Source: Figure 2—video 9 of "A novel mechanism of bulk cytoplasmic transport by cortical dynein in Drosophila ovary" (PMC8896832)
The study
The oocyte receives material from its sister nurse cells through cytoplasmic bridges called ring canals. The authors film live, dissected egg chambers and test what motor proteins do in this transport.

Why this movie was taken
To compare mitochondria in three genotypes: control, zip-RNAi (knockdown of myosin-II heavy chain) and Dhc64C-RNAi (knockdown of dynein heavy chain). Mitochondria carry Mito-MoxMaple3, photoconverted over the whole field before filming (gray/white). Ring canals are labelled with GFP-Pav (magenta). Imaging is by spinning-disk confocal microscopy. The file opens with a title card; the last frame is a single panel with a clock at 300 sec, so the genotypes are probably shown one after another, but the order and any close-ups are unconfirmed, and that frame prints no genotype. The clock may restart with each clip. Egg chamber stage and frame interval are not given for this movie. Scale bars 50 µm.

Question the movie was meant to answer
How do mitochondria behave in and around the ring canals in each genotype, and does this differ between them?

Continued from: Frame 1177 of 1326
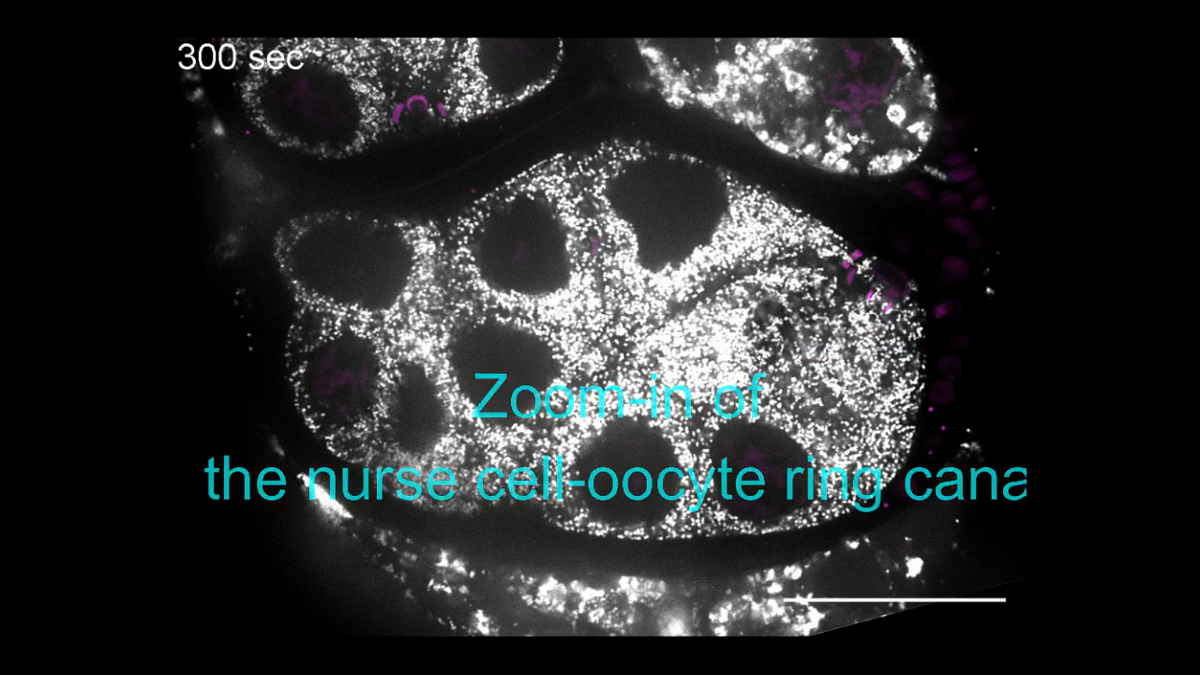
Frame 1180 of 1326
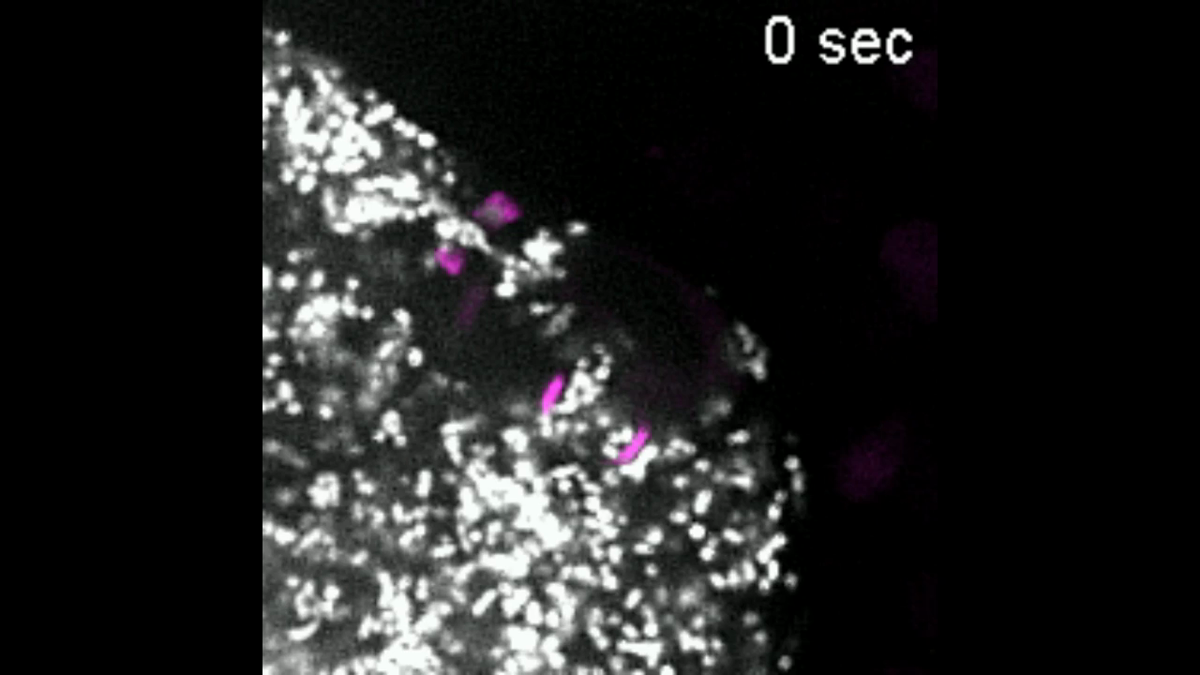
The dynein-depleted cyst keeps open bridges into its tiny oocyte, so sealed canals do not explain the near-stall. GFP-Pav marks two openings whose edges lie roughly 4 and 5 µm apart, narrower than the nearly 7 µm between edge centres in control and zip-RNAi but still several mitochondria across. Mitochondria sit in both: a thin string threads the anterior canal to a compact clump just beyond, and a loose group spans the posterior one, with a clump on the oocyte side. Cargo can therefore reach and occupy the canals when dynein is depleted, perhaps by diffusion or residual dynein, or it may have been left there earlier.

The oocyte holds little else, only a few mitochondria along its posterior edge. Most of it is a mitochondria-free space with a faint GFP-Pav outline, consistent with the nucleus. A sparse oocyte beside crowded nurse cells fits failed onward transport, though the nucleus leaves little room for a fan.

The clock has restarted at 0 sec, so no movement is shown; the test is whether the string and clumps advance.

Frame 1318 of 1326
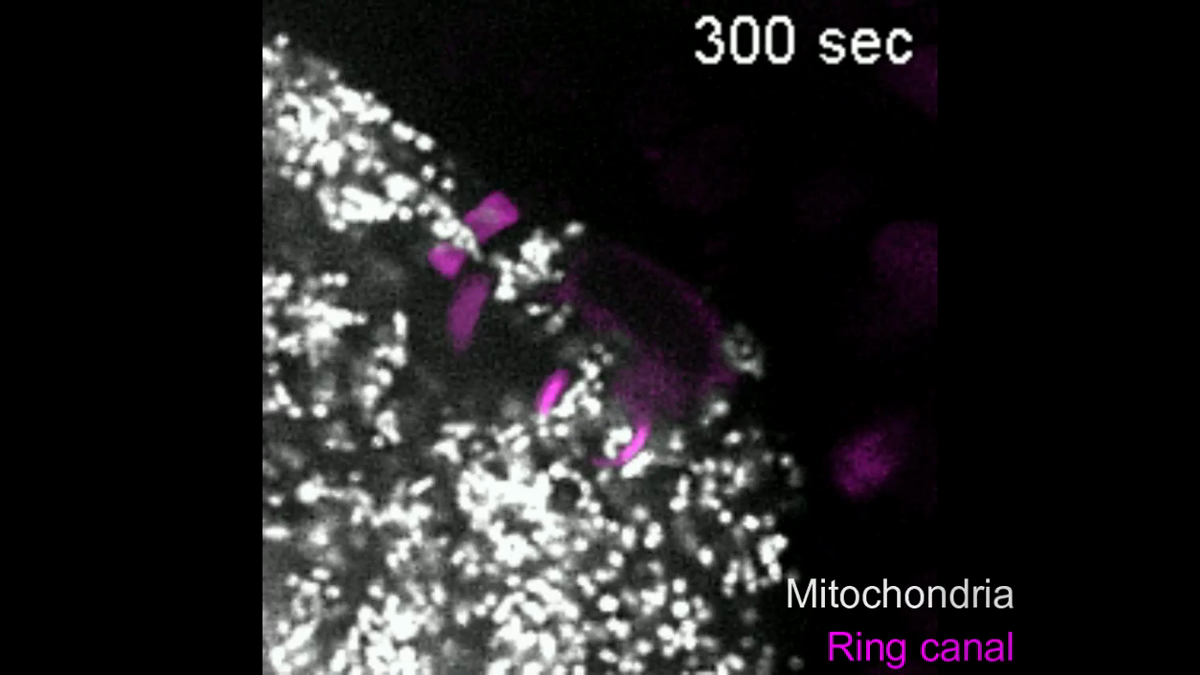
Dynein-depleted nurse cells hold mitochondria at open ring canals without delivering them detectably. Over 300 sec the clump beyond the anterior canal keeps its place and roughly its size, while the thin string leading to it has parted by about 230-275 sec without an obvious gain in the clump. At the posterior canal, mitochondria shuffle around the same GFP-Pav edges and form no advancing fan. Net movement at either canal is close to zero, no more than about 5 nm/s, whereas control and zip-RNAi mitochondria move oocyte-ward at tens of nanometres per second or more. The nearby nurse cell patch rearranges only locally, as diffusion or residual motors would allow.

The oocyte's GFP-Pav now looks like a rim and posterior haze around a darker interior. That still fits a nucleus filling most of the cell: another Dhc64C-RNAi oocyte from the same study, with GFP-tagged Jupiter, has a large rimmed nucleus holding one big dark body. Its gradual rise here is probably display rescaling.

Across genotypes, control and zip-RNAi cells stir and send mitochondria through their canals into the oocyte, whereas Dhc64C-RNAi cells nearly stall. Dynein therefore looks more important than myosin-II here, although the tiny oocyte and narrower canals could contribute. These data do not separate direct hauling from microtubule-driven flow.

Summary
Nurse cells feed the oocyte through ring canals, so mitochondria there report whether cytoplasm or cargo is moving. In the control, nurse cells reshuffled mitochondria over 300 sec at nearly constant volume, and some nuclei became indented. Mitochondria left the canal into the oocyte at about 120 nm/s, slowing to about 30 nm/s several micrometres in, and the group just inside deepened into a fan about 9 µm long by 185-215 sec, through a canal that stayed about 6 µm wide. Nurse cells depleted of myosin-II also stirred and deformed their nuclei. Their mitochondria passed through the canal oocyte-ward at roughly 60-90 nm/s and spread beyond it at about 35-45 nm/s; the fan thinned by about 125-155 sec and then partly refilled. The dynein-depleted cyst had stocked nurse cells but a tiny oocyte, and for 300 sec its nuclei and dense mitochondrial patch hardly changed. Mitochondria lay in its open, narrower canals without measurable advance. Dynein therefore probably powers stirring and transport, either by hauling cargo or by moving microtubules that drag cytoplasm.

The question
The movie answers it for these three chambers. Mitochondria stir and move oocyte-ward through the canals in control (frames 133-505) and zip-RNAi (frames 553-919), but show little more than local jostling in Dhc64C-RNAi (frames 973-1318), where net movement at the canals is no more than about 5 nm/s. Mitochondria occupy canals in all three genotypes. The speeds are averages for groups of mitochondria, not tracks of individuals. Only one chamber per genotype was compared, so the slower movement in zip-RNAi than in the control just beyond the canal cannot be assigned to myosin-II, and knockdown strength is not shown. The tiny oocyte and narrower canals, about 4 and 5 µm between edge centres against nearly 7 µm in the others, could also limit flow after dynein depletion.

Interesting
1. Nurse cell nuclei indent or change shape in control and zip-RNAi but not in Dhc64C-RNAi. Dynein-driven flow or microtubules may push on them. Moderately sure; focal drift could contribute. Volume imaging with labelled nuclear envelope and microtubules, plus acute dynein inhibition in normally grown chambers, would test this.

2. In the zip-RNAi close-up, a nucleus tapering toward the canal is followed by a mitochondria-poor tongue; when it rounds away, mitochondria fill the lumen. The nucleus may narrow the route, perhaps because its positioning is weakened, but mitochondria move through the canal at similar speed before and after, so it does not block it. Flow may instead have drawn the nucleus out. Low confidence, from one canal with a possible focal shift. Imaging nuclei and actin cables in stage-matched controls and zip-RNAi would help.

3. Mitochondria look rounder and more evenly spread in Dhc64C-RNAi, whereas some in zip-RNAi are elongated and clustered around nuclei. Dynein may affect mitochondrial shape or distribution, but stage or health could explain it. Low to moderate confidence. Stage-matched shape measurements and membrane-potential dyes, with fission blocked, would separate these.

